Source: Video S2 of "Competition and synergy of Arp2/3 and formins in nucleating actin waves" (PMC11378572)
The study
The authors use total internal reflection fluorescence microscopy (TIRFM) to film the cortical actin waves of rat basophilic leukemia (RBL-2H3) mast cells, and ask how two classes of actin nucleators, the Arp2/3 complex and formins, behave and relate to each other in them.

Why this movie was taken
It is part of the basic description of the two nucleators imaged together, with no inhibitor. A living cell co-expresses the formin FMNL1 tagged with GFP and Arp3, a subunit of the Arp2/3 complex, tagged with mCherry. Left panel: FMNL1 alone; middle: Arp3 alone, both in inverted greyscale (darker means more signal); right: merge, FMNL1 green and Arp3 magenta. TIRFM shows signal at or near the membrane facing the coverslip. One frame every 4 s. The movie opens on a whole cell and ends on a closer view, played more slowly. Scale bar 10 µm.

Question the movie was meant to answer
How are FMNL1 and Arp3 distributed at the cell cortex, and how do their signals relate in space and time?

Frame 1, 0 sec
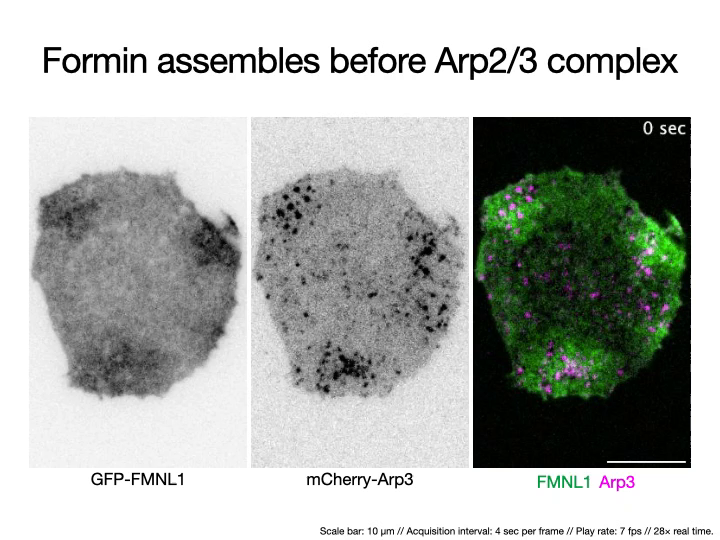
The ventral cortex of this mast cell is a thin actin network under the membrane, built by two kinds of nucleator. Formins such as FMNL1 start unbranched filaments and stay on their growing barbed ends; the Arp2/3 complex, followed here through Arp3, starts new filaments as branches on the sides of existing ones. In earlier work on RBL cells, active Cdc42 and the membrane-curving protein FBP17 travelled with actin in cortical waves, in which proteins are recruited and released in place, so the pattern moves without the cell moving. The experiment asks whether both nucleators join the same wave, and in what order.

At this moment the cell is well spread and its cortex is already uneven. FMNL1 is enriched in three broad, diffuse patches near the cell margin, over a weaker signal across the whole ventral membrane. Arp3 gathers in discrete puncta, densest in or beside those patches, with sparser ones under the cell centre where FMNL1 is low. The two are therefore regionally associated but organised differently: in the patch beside the small protrusion, FMNL1 reaches the edge while most Arp3 puncta sit further inward. That offset could reflect a time lag within a travelling wave, or simply a fixed spatial preference. The title claims formin comes first, but one frame cannot show order.

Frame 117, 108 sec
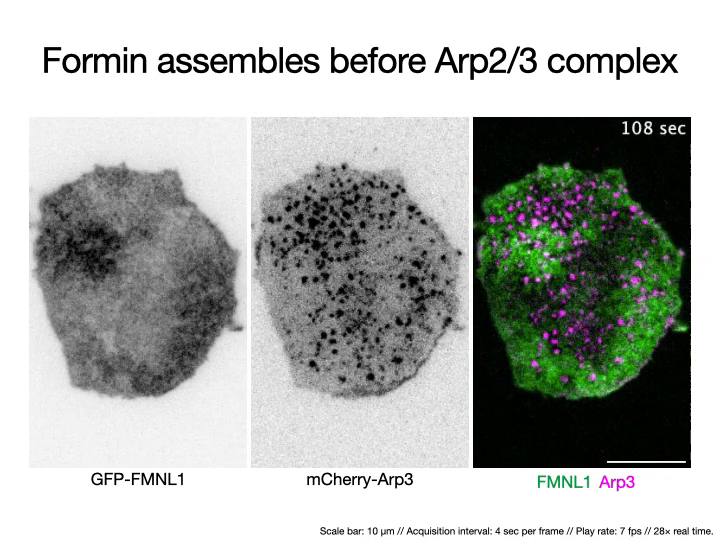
The mast cell's cortex is excitable, and FMNL1 and Arp3 now sweep across it in repeated waves while the cell stays in place. By 16 s, FMNL1 spans the mid-cell as a band, with a dense field of Arp3 puncta behind it, toward the margin where a patch stood at 0 s. The front covered roughly 10 µm in 16 s, far faster than the cell edge moves, so molecules are probably recruited and released locally.

A second wave starts near one flank by 32 to 36 s and crosses the cell roughly at right angles to the first, reaching the far flank by 72 s; Arp3 again lags on the side it came from. Because the offset turns with travel direction, the fixed spatial preference I left open is now unlikely: FMNL1 leads. By 108 s FMNL1 is divided between an inner patch near the far flank and an arc along the other side's margin, while many Arp3 puncta occupy the cortex between them, where FMNL1 is low.

Formin-made filaments could serve as mothers for Arp2/3 branching, or a shared upstream signal could recruit Arp2/3 later; order alone cannot decide.

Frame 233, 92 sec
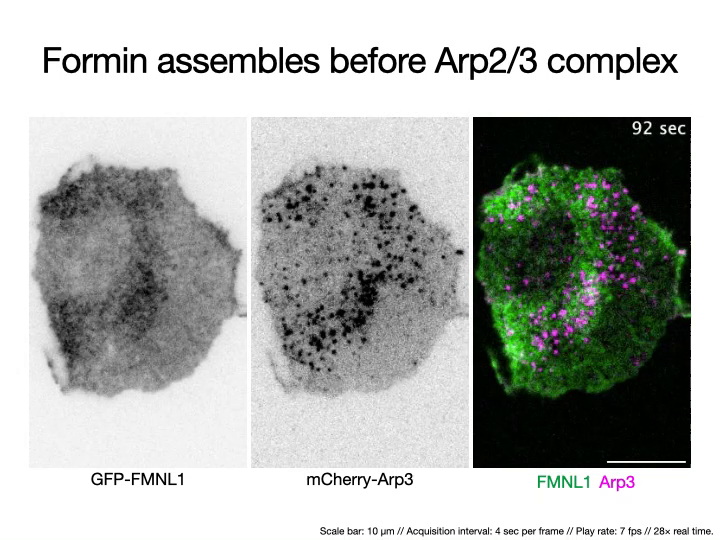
The mast cell's cortex is cycling: each patch recruits FMNL1, then Arp3, loses FMNL1 and becomes available again. The clock has restarted, so this is a replay of the same recording and not independent confirmation, but it fills in more of the rhythm. FMNL1 is high on one flank near 0, 36, 72 and 108 s and peaks at mid-cell near 22, 60 and 96 s, suggesting a period of roughly 36 s. Cortex near the opposite flank is FMNL1-rich at 72 s, depleted at 92 s and enriched again at 108 s.

At 92 s the mid-cell FMNL1 band is fed from two sides: one part is the front that left the flank margin at 72 s, and the other curls back from the margin across the cell. Arp3 puncta overlap each part and trail on the side it came from, which supports the order noted earlier. The cleared zone ahead, poor in both nucleators, is probably still recovering from the previous wave, through delayed inhibition or depletion of an activator; these markers cannot say which.

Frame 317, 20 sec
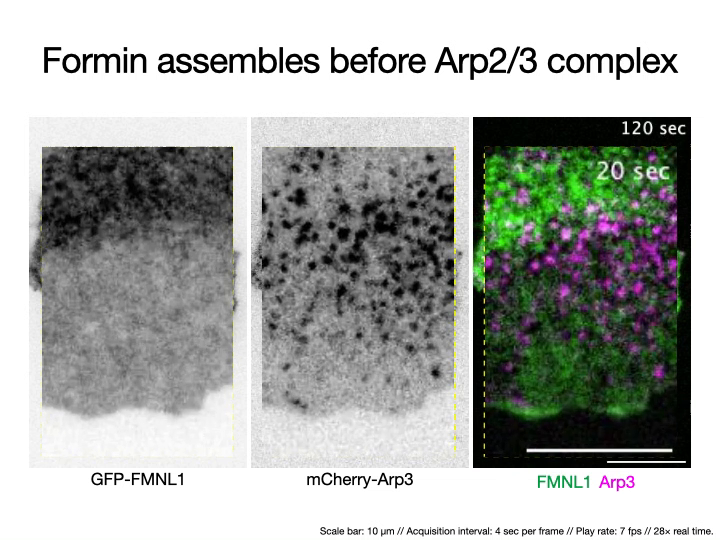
Each stretch of this mast cell's cortex gains FMNL1 first, adds Arp3 puncta within seconds, then loses FMNL1 while the puncta persist longer. By 104 s FMNL1 had filled the cleared zone that I thought was recovering, so it was excitable again; by 116 s FMNL1 had moved on and built up strongly along one flank where Arp3 was still sparse.

The closer view, probably a replay of one wave, shows the order best. At 4 s FMNL1 and Arp3 overlap near the margin, but by 12 s Arp3 trails on the margin side, and at 20 s it extends well behind the FMNL1 band. FMNL1's trailing edge moves about 10 µm in 16 s, and the offset suggests a lag near 5 s, about one sampling interval. Puncta are already thinning near the margin, so Arp3 leaves too. Its clustering within a broader FMNL1 zone suggests that Arp2/3 needs an additional local cue, such as concentrated activators.

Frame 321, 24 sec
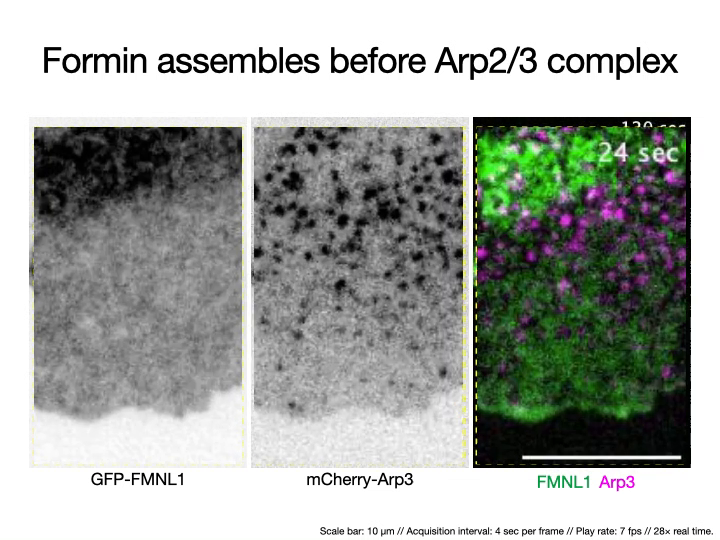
Over these 4 s the cortex releases FMNL1 unevenly, so the trailing edge of the wave tilts. Measured against the scale bar, because the view is still enlarging, FMNL1 retreats about 2 µm from the margin on one flank but only about 1 µm on the other. There it intensifies, so the wave seems to be turning toward that flank.

The Arp3 puncta stay put. Most can be found again within about 0.1 µm of their old position while FMNL1 clears from around them, direct support for nucleators being recruited and released in place rather than carried along. A few puncta inside the FMNL1-rich cortex strengthen, while those nearest the margin fade, so Arp3 is assembling and disassembling at opposite ends of the same wave.

The Arp3-rich, FMNL1-poor zone is up to about 6 µm deep on the flank that cleared first and shallower on the other, which at the earlier speed means Arp3 outlasts FMNL1 by up to about 10 s. My 5 s lag was therefore probably too short for release. Arp2/3 in branch junctions may simply leave more slowly, as branches dissociate.

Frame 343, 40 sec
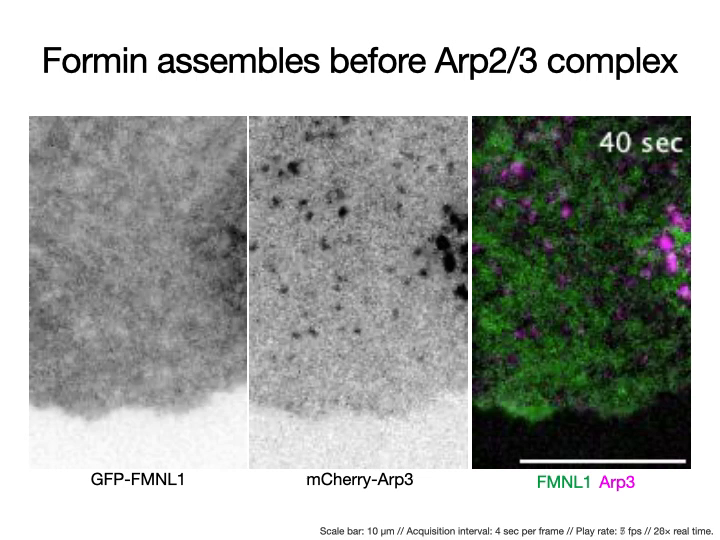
The cortex finishes one nucleation cycle and begins another. FMNL1 clears first: its last remnants leave the view inward by 32 s, so it did not turn toward the flank as I suggested. Arp3 puncta stay put and fade over the next 8 to 12 s, starting near the margin where FMNL1 left earliest. A few are still visible at 40 s, consistent with Arp3 outlasting FMNL1 by roughly 10 s, with wide variation between puncta.

A new wave then enters from the opposite flank; in the whole-cell view it began near that flank's margin at about 32 s, outside this closer view. FMNL1 rises here faintly at 36 s, with only a few Arp3 puncta; by 40 s it has spread and strengthened, and Arp3 has formed a dense cluster inside the broader FMNL1 zone. Any formin lead is within one 4 s interval, because near the margin too both markers rise in the same 32 s frame.

That flank lost FMNL1 before the other, so it has probably had longer to recover. Lingering Arp3 puncta elsewhere do not stop the cell from restarting.

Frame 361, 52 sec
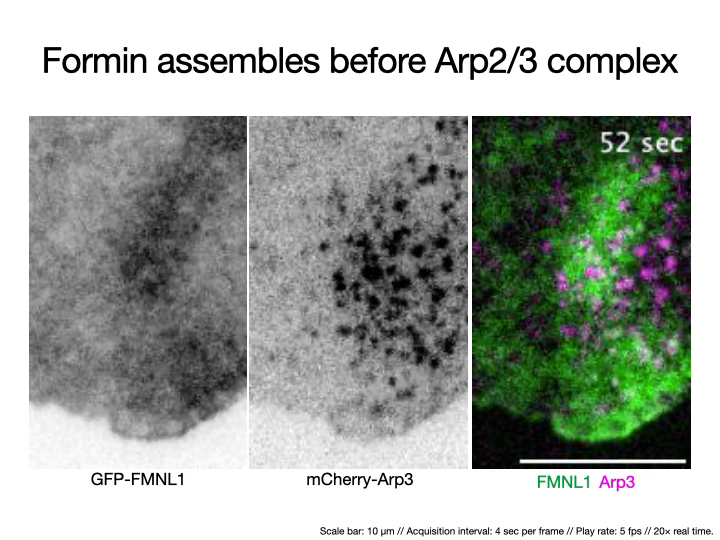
This wave passes through its full nucleator sequence in about 12 s, and the cell edge pushes outward as it does. FMNL1 spreads inward from the flank between 40 and 48 s at roughly 0.5 µm/s, then advances little by 52 s. By then the original patch has cleared from its middle, leaving an inward band and a second FMNL1-rich zone along the margin. The cleared cortex between them still holds many Arp3 puncta, again outlasting FMNL1.

At the leading edge the order is less clear. Arp3 puncta already reach near the FMNL1 front at 48 s, mostly faint, and several strengthen by 52 s. Arp3 buildup therefore lags, but its first arrival here is within one 4 s interval.

From 44 s the margin bulges outward, by nearly 2 µm at 52 s. A thin Arp3 rim a few micrometres long lines the edge at 44 s, just as the bulge begins and before FMNL1 has risen at the edge itself; at 48 and 52 s FMNL1 fills the bulge and Arp3 there is diffuse. Arp2/3 may therefore start this protrusion, though membrane settling onto the coverslip could contribute.

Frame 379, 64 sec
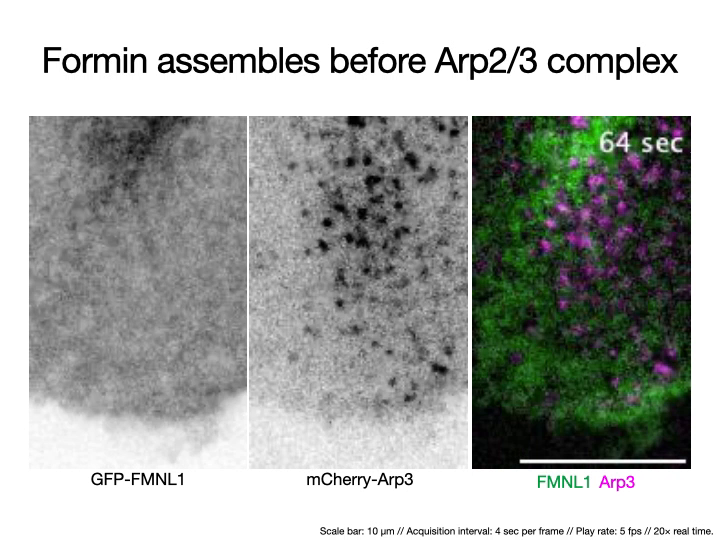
The cortex releases FMNL1 from the flank while the inward band carries on as a travelling wave, leaving Arp3 behind. The band's trailing edge moves about 6 µm inward in 12 s, so the pause near 52 s was brief. Inside it, Arp3 is crowded and partly diffuse at 56 s, then resolves into discrete puncta as FMNL1 moves on. By 64 s the puncta are strongest where FMNL1 left last and faint nearer the margin, so Arp3 release follows the same path, later.

The marginal FMNL1 zone behaves differently. It peaks at 56 s and is nearly gone by 64 s, and Arp3 answers it less strongly: partly as diffuse signal, with puncta covering about half the area they reached on the inner flank. FMNL1 enrichment alone therefore does not guarantee dense Arp3 puncta; a co-activator or available Arp2/3 may be limiting.

The protrusion keeps extending until 60 s while the cortex behind its rim dims in both channels, and by 64 s only a ragged, faint fringe remains beyond the firm edge. The membrane has probably lifted or thinned rather than simply retracted, which keeps changing coverslip contact a real possibility for the bulge.

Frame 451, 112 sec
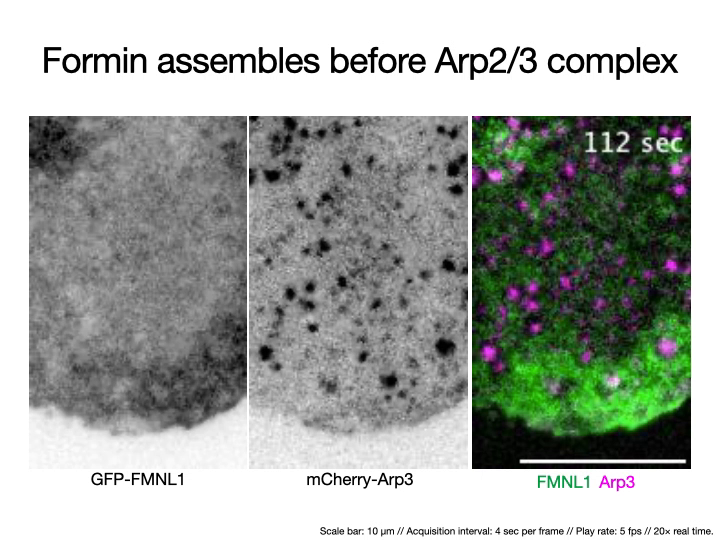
The cortex completes one cycle and fires again, with the wave changing course rather than retracing a fixed track. By 80 s the FMNL1 band has swept to the opposite flank with Arp3 trailing. FMNL1 then returns across the cleared interior, while a smaller FMNL1 and Arp3 patch appears on the other side. By 96 s FMNL1 fills the middle; the two activities may have merged, but their paths are not resolved well enough to be sure. The middle last held the band near 60 s, so recovery fits the earlier 36 s rhythm.

At 96 s dense Arp3 overlaps FMNL1, which extends further toward the margin. By 104 s FMNL1 has moved outward as an arc and into a separate inner patch, leaving Arp3 between them, much thinned by 112 s.

FMNL1 stays strong at the margin from 104 to 112 s, where Arp3 forms a few large puncta, diffuse signal and a thin rim along the edge. This again suggests that FMNL1 is not sufficient for a dense field of Arp3 puncta. The edge advances slightly meanwhile, with the rim in place.

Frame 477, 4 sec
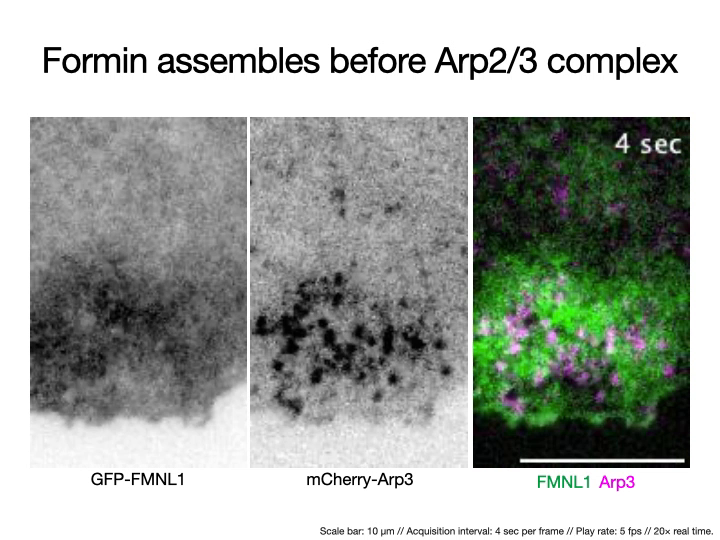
The cortex releases the marginal FMNL1 by 120 s, except for a flank patch and a thin edge rim, without a dense Arp3 field following. Arp3 did respond there, but mostly as diffuse signal and scattered puncta, so FMNL1 enrichment need not lead to dense Arp3 puncta. The edge moves out by about 1 µm from 112 to 120 s, and the strip behind its advancing rim is poor in both markers, probably because newly extended membrane arches over the coverslip and touches mainly at the rim. That could hide some Arp3 in the strip, but not across the neighbouring cortex.

The clock then restarts, so this is the earlier wave again rather than new evidence, but its first 4 s are informative. At 0 s a compact Arp3 cluster sits inside a broader FMNL1 zone. By 4 s FMNL1 has intensified and spread inward about 2 µm or more, and new Arp3 puncta fill flanking cortex that already held FMNL1. FMNL1 still leads by 1 to 2 µm, roughly a 2 to 4 s lag at this speed. Near the margin FMNL1 is already thinning around some puncta, so its release begins while Arp3 is still assembling ahead.

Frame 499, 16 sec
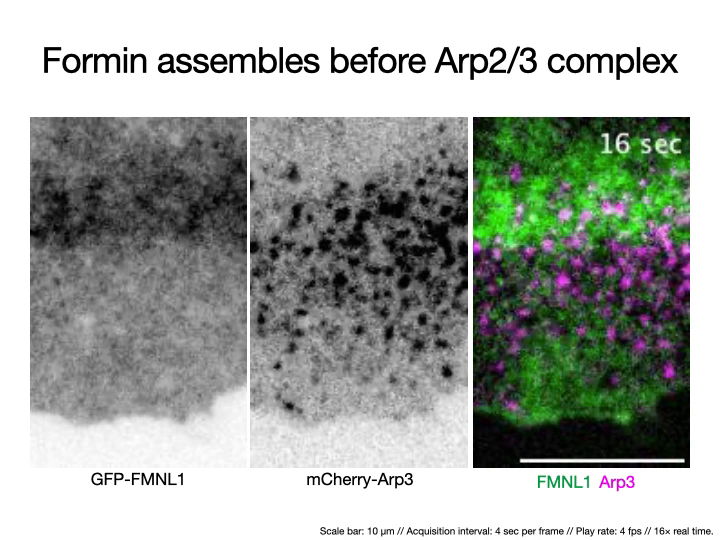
The wave now separates into an FMNL1 front and an Arp3 wake as the cortex recruits FMNL1 further inward and releases it behind. This is the replayed wave, so the value here is in its timing. The FMNL1 front advances about 7 µm in 12 s, roughly 0.6 µm/s. Its trailing edge is tilted at 8 s because one flank clears first, but by 16 s the other has caught up and the edge is nearly straight.

Arp3 starts while FMNL1 is still rising, not after its peak: micrometre by micrometre, Arp3 reaches half its rise only about 1 to 2 s after FMNL1, less than one 4 s interval. Formin's lead in onset is therefore short; the larger separation comes from Arp3 leaving later. One group of puncta near the front at 12 s should not be counted, because it was already there at 4 s, before FMNL1 arrived, and only strengthened in place. Most puncta near the margin fade by 16 s, but one stays bright throughout.

On the flank that cleared first, FMNL1 is strong at 16 s with few Arp3 puncta; the opposite flank has dense ones. Activators of Arp2/3 probably differ locally.

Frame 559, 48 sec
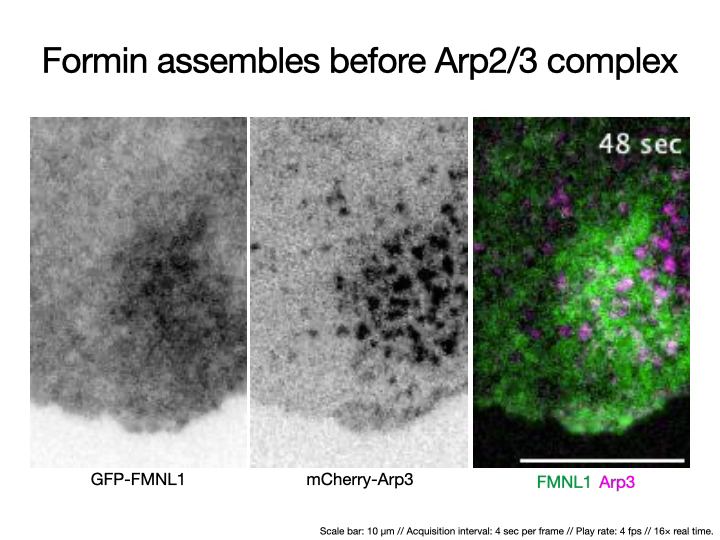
The cortex closes one nucleation cycle and starts the next along a new path, with the order of nucleators turning to match. This is the same wave replayed, so it adds timing rather than an independent example. FMNL1 leaves the view inward by 32 s, and the stationary Arp3 puncta thin out behind it. The flank that re-fires lost FMNL1 at about 16 s and regains it faintly at 36 s, so recovery takes roughly 20 s, most of it while Arp3 was still fading there.

The new wave spreads from that flank, about perpendicular to the last. By 48 s FMNL1 is already low around strong Arp3 puncta nearest the origin, so its stay there is only about 8 to 12 s, and clearing starts earlier than my 52 s estimate. Fainter puncta reach almost to the FMNL1 front, keeping the onset lag within about one interval. The bulging edge is again lined by a thin Arp3 rim at 44 s, before FMNL1 builds up at the edge by 48 s, so this protrusion does not follow the formin-first order of the wave.

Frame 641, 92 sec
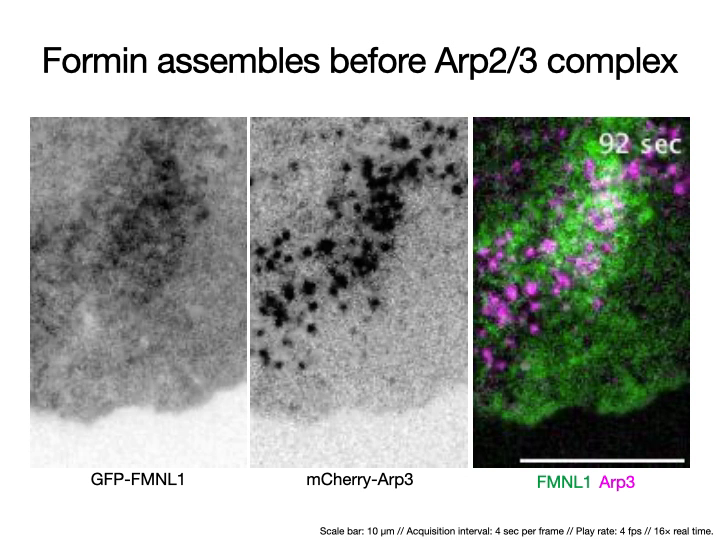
The cortex steers its nucleation wave around a curve and then re-excites the interior. This is the replayed wave, so it refines the path. FMNL1 travels from the original flank to the deeper cortex by 60 s, reaches the opposite flank by 76 s and concentrates nearer the margin there by 84 s. Arp3 puncta trail at each turn, so the nucleator order turns with the wave.

Meanwhile, a separate wave comes in through the deeper cortex on the first side: FMNL1 is up there by 76 to 80 s and dense Arp3 by 84 s. The whole-cell view showed this activity starting at that side's margin, outside the closer view. By 92 s Arp3 forms a nearly continuous arc linking both sites, with the strongest FMNL1 between them. That makes the merger I left open more likely. FMNL1 extends about 1 µm past the arc toward the cleared flank, while Arp3 persists where FMNL1 has already dropped on the far side.

The cleared flank stays poor in both nucleators some 40 s after firing. It may be excitable again but waiting for a wave to arrive.

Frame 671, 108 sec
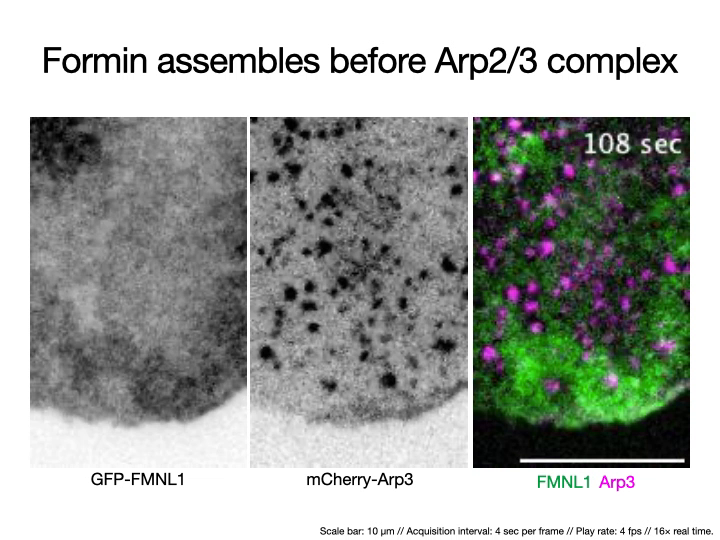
The cortex turns a merged activity into two diverging waves, leaving an Arp3-rich, FMNL1-poor zone between them. FMNL1 fills the middle at 96 s, but by 100 s it has separated into a patch moving deeper and a broader front approaching the margin. This is the replayed wave, now sampled more finely. Fronts leaving roughly at right angles to the Arp3 arc are what colliding excitable waves can do when each blocks the other and they fuse, though I am inferring the collision.

The front crosses the flank that was quiet at 92 s, supporting my guess that it had recovered and was waiting for a wave. Arp3 puncta extend toward the margin at 96 to 100 s, then many in the middle fade by 108 s, while several older ones on the other side persist, so punctum lifetime varies.

FMNL1 accumulates along the margin with few Arp3 puncta and a thin Arp3 rim at the edge, which smooths and advances by about 1 µm. Actin assembled there by either nucleator could contribute to this advance.

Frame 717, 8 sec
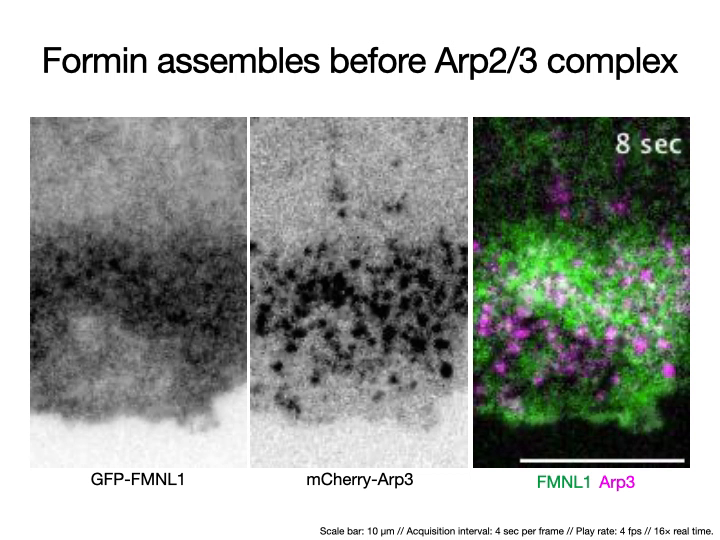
The cortex ends one cycle without a dense Arp3 field following the marginal FMNL1, which shrinks toward one flank by 116 s while older Arp3 puncta fade in place. The clock then restarts, and the replayed wave shows how the two nucleators spread together.

At 0 s FMNL1 already spans most of the margin, while Arp3 is a cluster about 6 µm wide inside it. By 4 s Arp3 puncta fill nearly the full width, so Arp2/3 joins cortex that already holds formin. Both fronts then move inward at about 0.5 µm/s, with FMNL1 1 to 2 µm ahead, so the onset lag stays at only a few seconds.

FMNL1 clears first roughly where the Arp3 cluster began, leaving a hole by 8 s. That fits delayed negative feedback, perhaps tied to branched actin, but that spot may simply have fired earliest. Arp3 there has already weakened to faint puncta while those around it stay strong, so the roughly 10 s by which I said Arp3 outlasts FMNL1 does not hold everywhere.

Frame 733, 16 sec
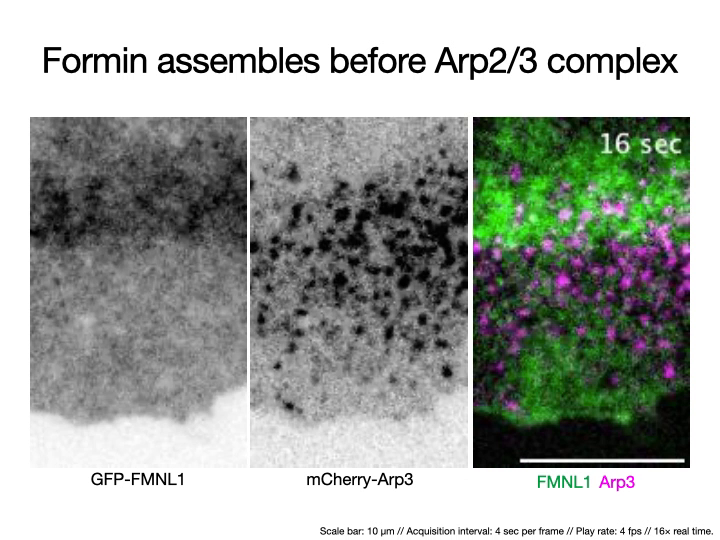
The cortex separates formin and Arp2/3 as FMNL1 pulls ahead in the replayed wave. FMNL1's front moves inward by roughly 5 to 6 µm in 8 s, at about 0.6 to 0.7 µm/s, while FMNL1 leaves the margin side at a similar pace. The dense Arp3 front advances more slowly and unevenly: it is about 1 µm or less behind FMNL1's front at 8 s, but by 16 s it lags by about 2 µm on one flank and about 3 µm on the other, where it lies close to FMNL1's trailing edge. The delay therefore grows from at most about 2 s to roughly 3 to 5 s, probably because activators of Arp2/3 build up at different rates.

Two small groups of Arp3 puncta sit just ahead of FMNL1's front at 8 s, and one strengthens in place as FMNL1 arrives. This group predates the wave there and cannot time onset. It may be a leftover or a separate actin site, perhaps endocytic. Formin first describes the wave's main Arp3 recruitment, not every punctum.

